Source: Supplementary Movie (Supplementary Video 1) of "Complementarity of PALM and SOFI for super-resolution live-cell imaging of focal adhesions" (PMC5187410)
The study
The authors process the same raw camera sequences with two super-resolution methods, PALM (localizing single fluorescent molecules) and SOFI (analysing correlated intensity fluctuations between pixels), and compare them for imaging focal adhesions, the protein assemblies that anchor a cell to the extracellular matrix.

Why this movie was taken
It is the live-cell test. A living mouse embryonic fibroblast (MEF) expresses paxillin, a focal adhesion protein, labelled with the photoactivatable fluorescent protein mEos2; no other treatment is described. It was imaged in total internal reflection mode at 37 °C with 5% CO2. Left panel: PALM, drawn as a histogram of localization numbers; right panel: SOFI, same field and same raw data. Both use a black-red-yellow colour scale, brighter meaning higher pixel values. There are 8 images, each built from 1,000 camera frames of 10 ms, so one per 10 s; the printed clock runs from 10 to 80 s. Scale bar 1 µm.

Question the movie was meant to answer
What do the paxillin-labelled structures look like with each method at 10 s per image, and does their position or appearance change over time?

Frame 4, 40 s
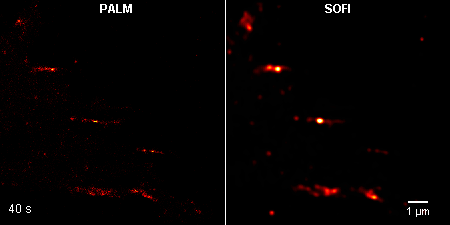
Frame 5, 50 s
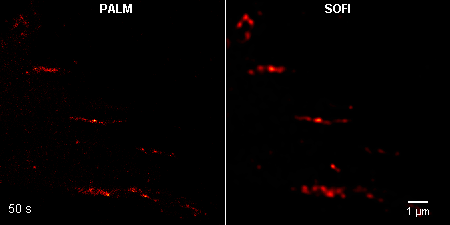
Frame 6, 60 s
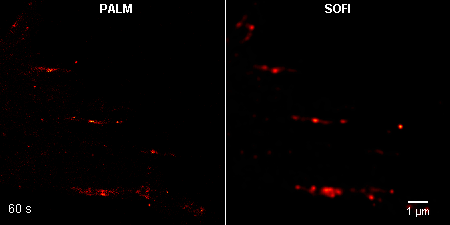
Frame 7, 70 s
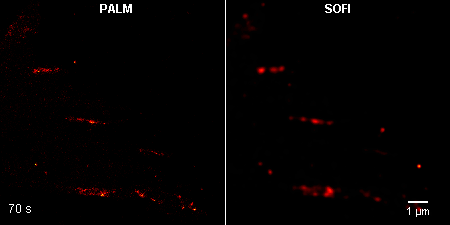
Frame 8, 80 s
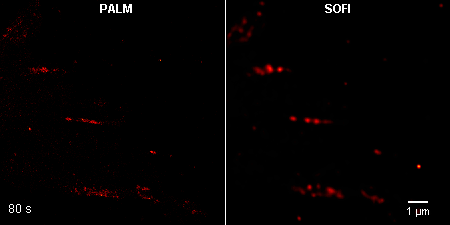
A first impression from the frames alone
Inner end gains paxillin while the outer part is lost: possible end-to-end remodelling. Seen: from 40 s a spot, then a streak, appears inward of the original inner end and remains to 80 s in both methods, about 0.5-0.7 µm farther in. The outer segment, present at 50-60 s, is nearly gone at 70-80 s. The mid-streak cluster moves far less, so the whole adhesion did not slide. Established: adhesions lengthen along actomyosin tension, but usually more slowly. Inference: inward growth with outer-end loss, or gradual unmasking of a previously undersampled end. Persistence over five images favours a real site.

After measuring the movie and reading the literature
Adhesion gains its inner end, loses its outer
In one of the five anchoring sites measured in a single living cell, the protein paxillin built up at the end facing the cell interior and declined at the outer end within 80 seconds, while the site's bright middle moved far less.

What cannot be tested comes first: there is no second movie, actin or edge marker, conventional paxillin image or drug. The cause is therefore unknown, and the claim concerns one adhesion of five in one cell.

A focal adhesion is a protein plaque tying contractile actin to the surface beneath the cell. When it appears to travel, it may slide whole or be rebuilt, adding protein at one end and losing it at the other. The first reader suspected the second in the middle adhesion.

The inner half of that claim survives. Decoded localization counts just inside the original inner end rise from 21 to 121 between 10 and 80 s, while the whole field loses 30%. Sliding the same window over all five adhesions, the four largest rises among 49 windows all lie at this end; the best elsewhere is far smaller. With noise set at the six-times-Poisson level measured on adhesions, the rise is about 4 standard errors. A profile fixed in time is rejected, and 12 window choices agree. A candidate bead stays within about a pixel. The gain starts by 20-30 s, earlier than first written.

The outer half is weaker. Counts there fall from 131 to 16-32 in two drops, but four windows on other adhesions fall more, so a regional change, bleaching or both may be responsible. The core is nearly fixed in PALM, while the SOFI peak moves inward by about 0.2 µm and jumps at 80 s, so some sliding is possible. SOFI sums do not confirm the rise numerically. Inner ends of the top and bottom adhesions are flat, and the small right adhesion moves outward.

The paper measures inward motion of the top adhesion only, by centre of gravity, and sums the middle one over time. Supplementary Fig. 6 reports image quality only. A referee asked whether all adhesions move alike; this was left for future work.

The nearest known result is treadmilling by proximal binding and distal unbinding, described as established in PMC2923603; PMC12642665 argues that sliding is this process. What remains new is small: the opposite end changes can be seen at 10 s per image in one adhesion. The inner shift, about 0.5 µm/min, exceeds published elongation and actin flow in another cell type, but a small cluster joining in line would look the same.

My reading: real extension at the inner end, about 65%; a new case of a known kind. Many adhesions imaged conventionally with actin would decide it.

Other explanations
1) Unmasking of an undersampled, pre-existing inner end. For: sparse images, blinking. Against: the inner window held 21, 39, 56 early against about 100 late, z 4.2 at measured overdispersion; largest of 49 windows; background did not rise. About 8%.

2) A separate small paxillin cluster or adhesion appearing in line, just inside. For: discrete spot with a gap at 40 s; spots at 40, 60 and 80 s differ in position. Against: continuous streak at 50 and 70 s; first gain borders the old end (x 75-79 at 20-30 s). About 17%; not separable here from growth.

3) Local height change in the TIRF field. Not testable; neighbouring background flat or falling. About 5%.

4) Whole-field drift or rigid sliding of the adhesion. Against: bead stable, PALM core peak within 5 px, one adhesion moves the other way. Partial sliding of about 0.2 µm is allowed by the SOFI peak (93 to 89) but is too small for the inner shift. About 5%.

5) Bleaching alone: can explain part or all of the outer loss, cannot raise the inner count.

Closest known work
NEAREST: PMC2923603 (opened), a theory paper that states, from earlier fluorescence work, that adhesions grow at the proximal end by binding and resorb at the distal end, called treadmilling, directed toward the stress fibre. Same pattern; no super-resolution data.

PMC12642665 (opened; 2025 preprint): predicts sliding is treadmilling with retrograde actin flow, not an intact plaque moving.

PMC3726642 (opened): GFP-paxillin elongation peaks at 0.15 µm/min and actin flow is 0.3 µm/min, in U2OS cells; our shift is faster.

PMC5187410 (source, opened): inward motion of another adhesion in the same movie, not resolved by end.

PMC11217342 (opened): centripetal sliding and disassembly after local contractility. PMC8007706 (opened): inward sliding with mutant integrin. PMC6639384 (opened): sliding common; stable paxillin clusters mostly proximal. PMC3136503 (opened): paxillin tracking, sliding left for later. PMC4714978 (opened): stress-fibre elongation at adhesions about 0.25 µm/min.

NOT OPENED: Shroff et al. 2008, live paxillin PALM; a referee says it shows similar translocation. It may contain the same behaviour.

Left as new: only that the opposite end changes can be resolved at 10 s per image in one adhesion.

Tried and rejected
- Undersampling and chance choice of region: scan of 49 windows, static-profile null, 12 window choices; rejected for the inner end.
- Single blinking molecule: rejected for the series (occupied pixels 19 to 47-61), not for the 40 s spot alone.
- Drift: bead and PALM core peak stable.
- Display scaling and duplicated frames: grey levels identical, counts differ in every frame.
- Generality: tested and failed. Inner ends of the top and bottom adhesions are flat; the small right one moves outward.
- Outer loss as specific to this adhesion: rejected; four windows elsewhere fall more.
- SOFI as numerical confirmation: not usable; sums not monotonic.

